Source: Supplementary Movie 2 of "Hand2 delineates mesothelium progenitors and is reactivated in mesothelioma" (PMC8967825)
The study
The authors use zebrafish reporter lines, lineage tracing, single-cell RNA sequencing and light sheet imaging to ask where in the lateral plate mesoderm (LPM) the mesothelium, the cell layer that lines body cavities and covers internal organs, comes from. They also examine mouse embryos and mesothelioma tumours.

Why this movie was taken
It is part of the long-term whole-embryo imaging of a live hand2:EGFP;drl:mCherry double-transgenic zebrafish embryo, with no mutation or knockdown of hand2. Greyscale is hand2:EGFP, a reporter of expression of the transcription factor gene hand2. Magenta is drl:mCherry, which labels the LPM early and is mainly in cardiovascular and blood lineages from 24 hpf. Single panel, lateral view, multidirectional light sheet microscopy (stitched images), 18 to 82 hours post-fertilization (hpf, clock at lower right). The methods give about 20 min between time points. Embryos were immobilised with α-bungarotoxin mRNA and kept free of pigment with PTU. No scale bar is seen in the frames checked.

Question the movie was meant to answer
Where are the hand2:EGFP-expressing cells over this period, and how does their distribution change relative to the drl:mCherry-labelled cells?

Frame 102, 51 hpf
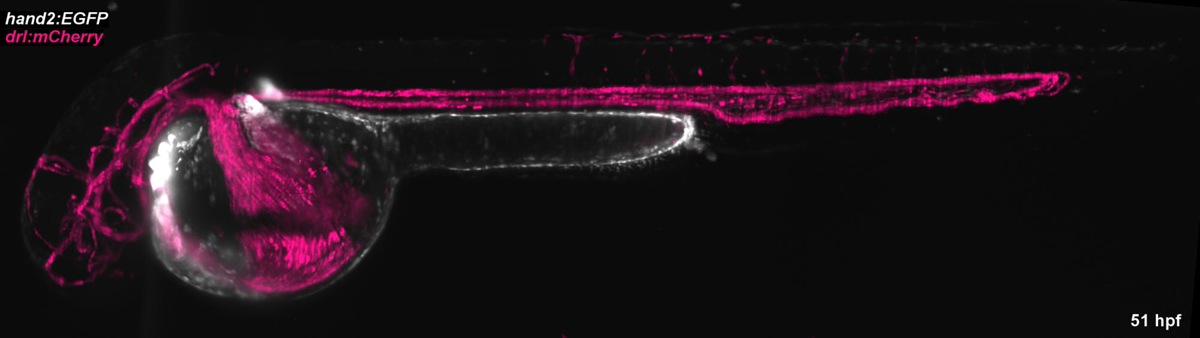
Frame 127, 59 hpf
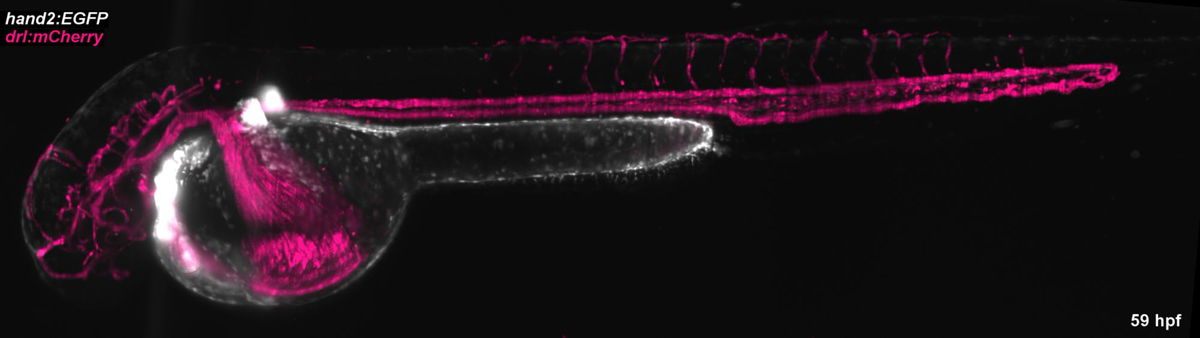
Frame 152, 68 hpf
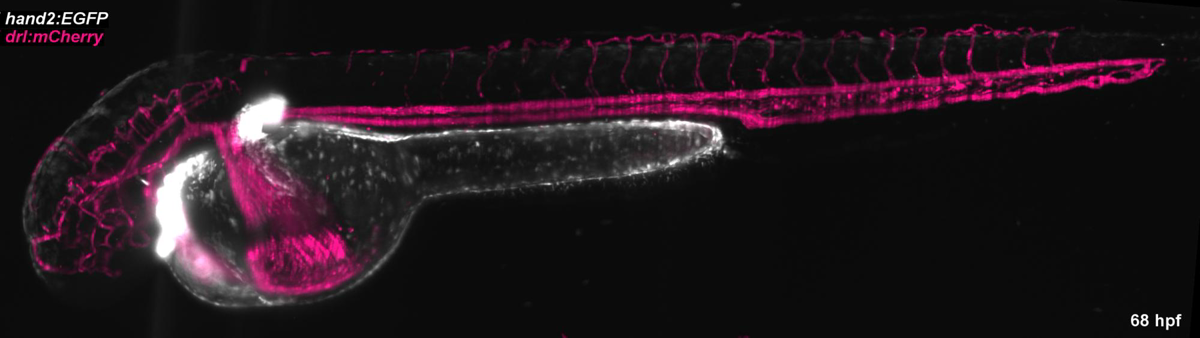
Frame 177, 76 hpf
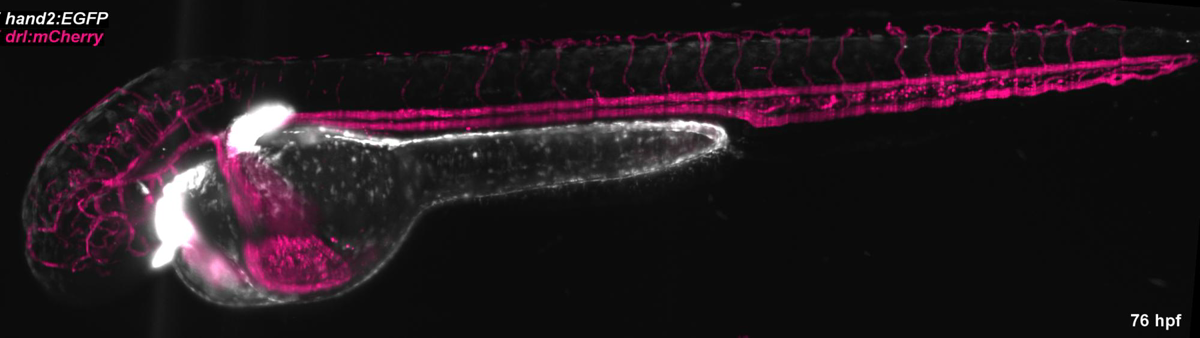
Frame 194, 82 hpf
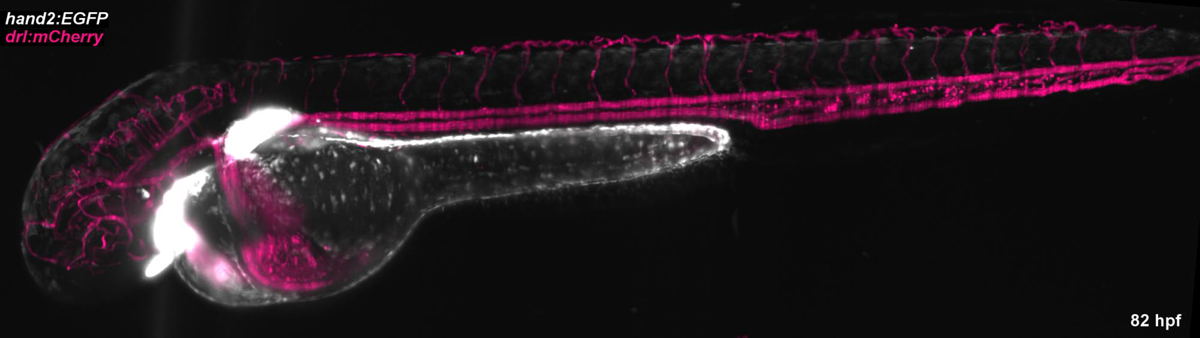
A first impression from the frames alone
Hand2:EGFP cells first align beside the retreating yolk vein, then occupy its dimmed footprint as mottled cells. Seen: the veil below the fin draws into strands parallel to the rear of the drl:mCherry stream (about 65-74 hpf). As the upper stream dims behind its front edge, these strands become short mottled profiles (76-82 hpf). hand2:EGFP looks denser there than on the yolk farther back. Established: the common cardinal vein over the yolk narrows as the embryo matures. Inference: mesothelial progenitors may use the vein as a substrate, cover the area it vacates, or help its regression. Alternatives are perivascular or fibroblast-like cells, or a layer at another depth that only overlaps in projection.

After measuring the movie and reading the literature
Body-lining cells already overlie a shrinking yolk vein
In one zebrafish embryo, hand2-reporter cells form a textured patch that already overlaps the rear edge of the blood stream on the yolk and slides ventrally with its neighbours while the stream narrows; following the vein and filling its place were not shown.

This rests on one embryo, and the tests that would decide it (optical sections, an endothelial and a mesothelial marker, more embryos, loss of the vein) cannot be run on these files.

On the zebrafish yolk, venous blood first runs as a broad stream, later enclosed by the common cardinal vein. Behind it, hand2:EGFP cells spread to form body-cavity lining. The first reader proposed that these cells align beside the retreating vein and then occupy its footprint.

The structures are real. Below the fin lies a hand2 patch denser than on the yolk behind, drawn into diagonal strands and later mottled. The strands follow the stream while rear cells point nearly dorsoventrally; this direction is lost by about frame 166. Alignment strength is ordinary.

The sequence is not as described. The veil already overlies the dim rear margin at 45-53 hpf. The striking joint sweep in fixed rows is partly geometry: the trunk sinks about 19 px, so an oblique edge slides leftward. Corrected, the bright rear edge retreats about 10 px and the faint trailing edge about 36. In frames 140-172, 4 of 4 strand patches moved ventrally (22-26 px) with hardly any forward motion; 4 rear patches moved 17-22 px, the trunk 7. The excess appears in only 1 of 3 time windows, and the ranges overlap in a second set of patches. This is mostly one sheet moving ventrally.

In the dim zone mCherry falls about 94% while EGFP and peak counts (about 9 to 7) stay nearly flat: the cells were there first. The strip vacated by the bright stream went from about 1 to 3 peaks, but the stream that stayed also gained peaks and also dimmed by half. Filling of the vacated place is therefore not shown.

What the dim zone is remains open. It is smoother than the bright stream in 11 of 13 frames sampled, suggesting blood at another depth or under tissue. Supplementary Fig. 7 has strands on the front side and no dense rear patch at 79 hpf, which speaks against generality. Movie 3 is probably the same embryo.

The paper already says the blood valley separates pericardium from parietal peritoneum, which migrates ventrally. What is left is a strand-textured overlap with the stream's rear margin. No closer case was found.

My inference: ventrally spreading peritoneum overlaps a narrowing stream, which uncovers it. Guidance by the vein, or a role in its regression, is untested.

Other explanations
1. Cells use the vein as substrate and follow or fill its retreat (about 8%). For: stream-parallel strands; small ventral excess in 1 of 3 windows; 1 to 3 peaks in the vacated strip. Against: almost no forward motion at 140-192; alignment precedes most retreat; 0 of 8 edge/front step correlations significant; the stream that stayed gains peaks equally.
2. Cells drive regression (about 2%). For: adjacency only. Against: nothing tests cause.
3. Different depths: the haze is deeper or far-side blood, or blood under tissue (about 35% that it matters; overlaps the best explanation). For: the dim zone is smoother than the bright stream in 11 of 13 frames sampled, and the haze below the veil in 10 of 10 from frame 138; Fig. 5A is a maximum projection. Against: dim zone rougher at frames 120 and 192, haze below the veil rougher at 120-132; the dim zone joins the bright stream at the fin base and shrinks with it.
4. Fin-base mesenchyme, perivascular or fibroblast cells (about 20%). For: contiguous with the fin base, denser. Against: motion shared with rear cells. Needs another marker.
5. Drift, glare or saturation alone (about 5% for the whole finding). Drift explains much of the chase, glare some late EGFP; neither explains discrete strands.

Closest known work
PMC8967825 (opened, source): same border and ventral migration; left as new only the overlap with the stream's rear margin, its strand texture, and mCherry clearing beneath it, in one embryo. PMC13404086 (passages opened): cardinal veins start open-ended and an endothelial sheet connects them to the heart by 50 hpf, citing Helker 2013 and Hamm 2016 (not opened); same vein, earlier, no mesothelium. PMC10266977 (passages opened): hand2:EGFP LPM cells form pre-anal fin fold mesenchyme, so hand2 cells here need not all be mesothelium; different site. PMC5132343 (abstract only): hand2 promotes vein formation in posterior mesoderm; different place and stage. 7 open-access title/abstract searches found no paper on hand2 mesothelium covering a narrowing cardinal vein.

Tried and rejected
Fixed-row kymograph and edge correlation: shared trends r up to 0.96, 0 of 8 step correlations significant, confounded by drift. The automatic hand2-front detector jumped in several rows and was not relied on. Fixed image zones exaggerated filling (EGFP 22 to 99); replaced by body-fixed zones. Filling of the vacated strip: rejected as specific, since only about 1 to 3 peaks and the kept stream gained too. Anisotropy strength: rejected, within rear-yolk range. Early Movie 3 registrations failed; redone in a check. Checks crashed.

